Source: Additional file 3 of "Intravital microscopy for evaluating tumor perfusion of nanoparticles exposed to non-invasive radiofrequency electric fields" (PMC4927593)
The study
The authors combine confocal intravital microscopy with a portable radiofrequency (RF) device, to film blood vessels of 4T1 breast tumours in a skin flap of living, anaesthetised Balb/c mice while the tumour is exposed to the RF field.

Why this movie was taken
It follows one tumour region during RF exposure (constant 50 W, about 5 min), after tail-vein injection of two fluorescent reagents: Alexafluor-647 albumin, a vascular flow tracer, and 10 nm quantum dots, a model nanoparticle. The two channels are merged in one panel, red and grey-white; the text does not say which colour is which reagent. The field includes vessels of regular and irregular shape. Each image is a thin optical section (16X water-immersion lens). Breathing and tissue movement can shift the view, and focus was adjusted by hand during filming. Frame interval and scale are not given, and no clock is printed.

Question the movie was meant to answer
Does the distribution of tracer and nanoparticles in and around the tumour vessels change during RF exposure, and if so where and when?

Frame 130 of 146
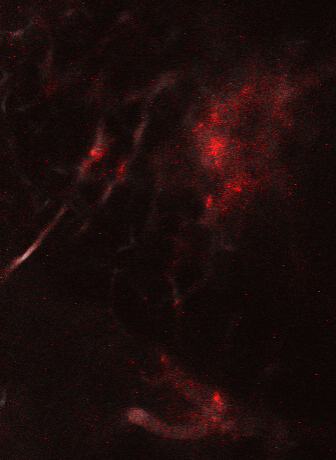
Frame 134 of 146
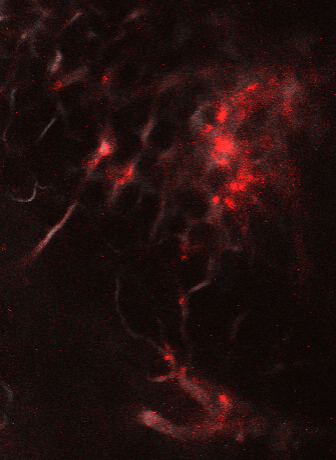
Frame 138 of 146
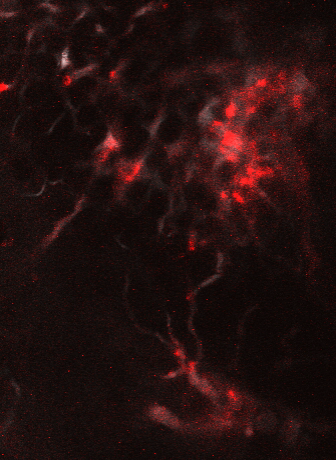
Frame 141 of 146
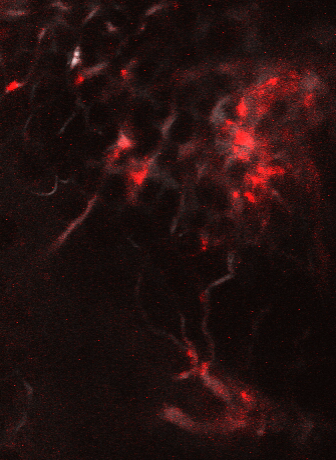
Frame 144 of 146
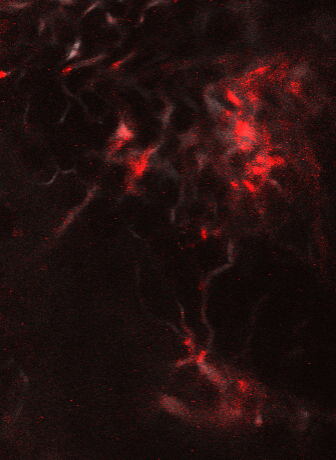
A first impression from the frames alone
A new single-reagent focus arises at a fork that was clean at a similar depth about twenty frames earlier. Seen: around frames 105-115 this stretch is a thin filled vessel without a focus. A faint trace appears along it by about 121-125, and by 134-146 it is among the brightest one-reagent sites outside the tangle, just where a fine capillary leaves the vessel. The neighbouring node on the far vessel offers a reference that changes much less early on. Inference: this may be the onset of retention caught at one site, through a leaky junction, slow flow at the fork, or a resident perivascular phagocyte. Its changing outline from streak to three corners follows depth and shear, so shape should not be read as growth.

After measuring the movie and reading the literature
A new nanoparticle leak starts at a fork
While one mouse tumour was heated by radio waves, injected nanoparticles began to collect at one fork of a vessel that had looked clean shortly before, and the blood-protein tracer then rose in the tissue around it, as a local leak would give.

What cannot be tested comes first: there is no z-stack, no wall or cell marker, and no unheated two-colour movie. The claim covers one fork in one animal.

The fork lies on a vessel between a bursting tangle and a second, already bright node. Figure 6 identifies red as quantum dots and grey as albumin. Quantum-dot excess at the fork stays near 10 from frames 84-99 to 114-117, then climbs to 17, 36, 55 and finally 184. The far node is no steady reference: it rises from 48 to 125 over the same span.

A blind comparison of matched windows asks whether this is special. Between 117-119 and 130-132, without a refocus, the fork has the largest gain of 109 vessel-bearing windows, and only 1 of 48 initially clean windows becomes bright. Across the refocus, 5 of 83 do; four overlap on the fork and one is a weaker spot elsewhere. New deposits are therefore rare, but the fork is not unique.

Depth is the main threat. One of five capillary patches clearly shows that the early plane was left in 115-132 and recovered after 133; a second helps modestly, two barely discriminate, and one beside the fork does not recover. No focus appears in 16 sampled frames from 46-99, but the optical section is said to be under 1 um, so gaps remain. Growth inside each refocus-free run is the stronger argument.

The site is not single-reagent at the end. Albumin around it rises from 12.8 to 24.9, with a mesh between dark rounded bodies, and the fork also tops the albumin ranking. Against a simple leak, albumin moves only from 12.6 to 14.2 before frame 133, and the large step coincides with refocusing. Boxes elsewhere rise a little too.

A local leak with particles retained at the fork fits best (about 0.62). Sticking in a slow junction fits the early streak but not the later mesh. A phagocyte or pericyte could hold the particles; nothing identifies one. Heat as cause is inferred from the setting.

The authors' Fig 6 and Fig 9a show the late deposit outside their box, while the text reports spreading only in irregular vessels. This fork is one possible exception, if its vessel counts as regular, which the paper does not say. Focal leaks in 4T1 tumours and a leak at a branch point under ultrasound are published, so this is a timed new case of a known kind.

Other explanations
1. A deposit that already existed came into the plane (the stated refuter): about 0.12. For: hand refocusing near 104-105 and 133, slow focus drift in 115-132, thin section, one depth patch that did not recover. Against: the decisive capillary patch returns after 133; 46-99 show no focus in 16 frames; within 117-132 nothing else gains as the fork does.
2. QDs stuck or clotted at a slow or blocked junction without leak: about 0.13. For: the first trace is a streak along the vessel, with little albumin change until 133. Against: the later albumin mesh lies off the vessel.
3. Uptake by a perivascular phagocyte or pericyte as main cause: about 0.1; it may act with a leak. For: irregular outline, QD stays focal. Against: uptake alone does not explain the albumin; no marker to test it.
4. Gain, display or bleed-through: under 0.03. Background percentiles move by 1-3 grey levels, spectra are separate, and the median window changes by 2.4 or less.
5. Repeated frames: none found at the threshold used.

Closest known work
Nearest: PMC4927593 (source, opened). Same movie and same kind of event, at the tangle. Left as new: timed onset at a junction of a neighbouring vessel.
PMC10674452 (passages opened): 4T1 tumours, intravital; focal perivascular microleakages, wider macroleakages and wall clusters, some tied to neutrophils or pericytes. Same kind of focal deposit; differs in particles, with no RF in the passages read.
PMC10887035 (passages opened): real-time dextran leak tied to a microbubble lodged at a branch point, two events. Same timed leak at a fork; the trigger is ultrasound.
PMC3928046 (passages opened): mild heating raises wall adhesion of micron-sized particles in breast tumours. Bears on rival 2.
PMC4025982: could not be opened.

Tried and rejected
The first search box was too wide: it gave an outlying 64.5 at frame 121 and maxima at its edge on other structures at 115-118, so it was narrowed. Total area above threshold was dropped as a control: it jumps with refocus (1983 px at frame 131, 4387 at 134), and QD area also grows elsewhere, e.g. 325 to 493 px at the bottom between frames 111 and 146. My earlier statement that several patches prove the depth return was too strong: one is decisive, one helps, two barely discriminate and one fails. 'Little change' in albumin elsewhere was also too strong. My earlier search count was wrong: there were nine searches, which found no RF-triggered leak at a fork; this is not proof of absence.

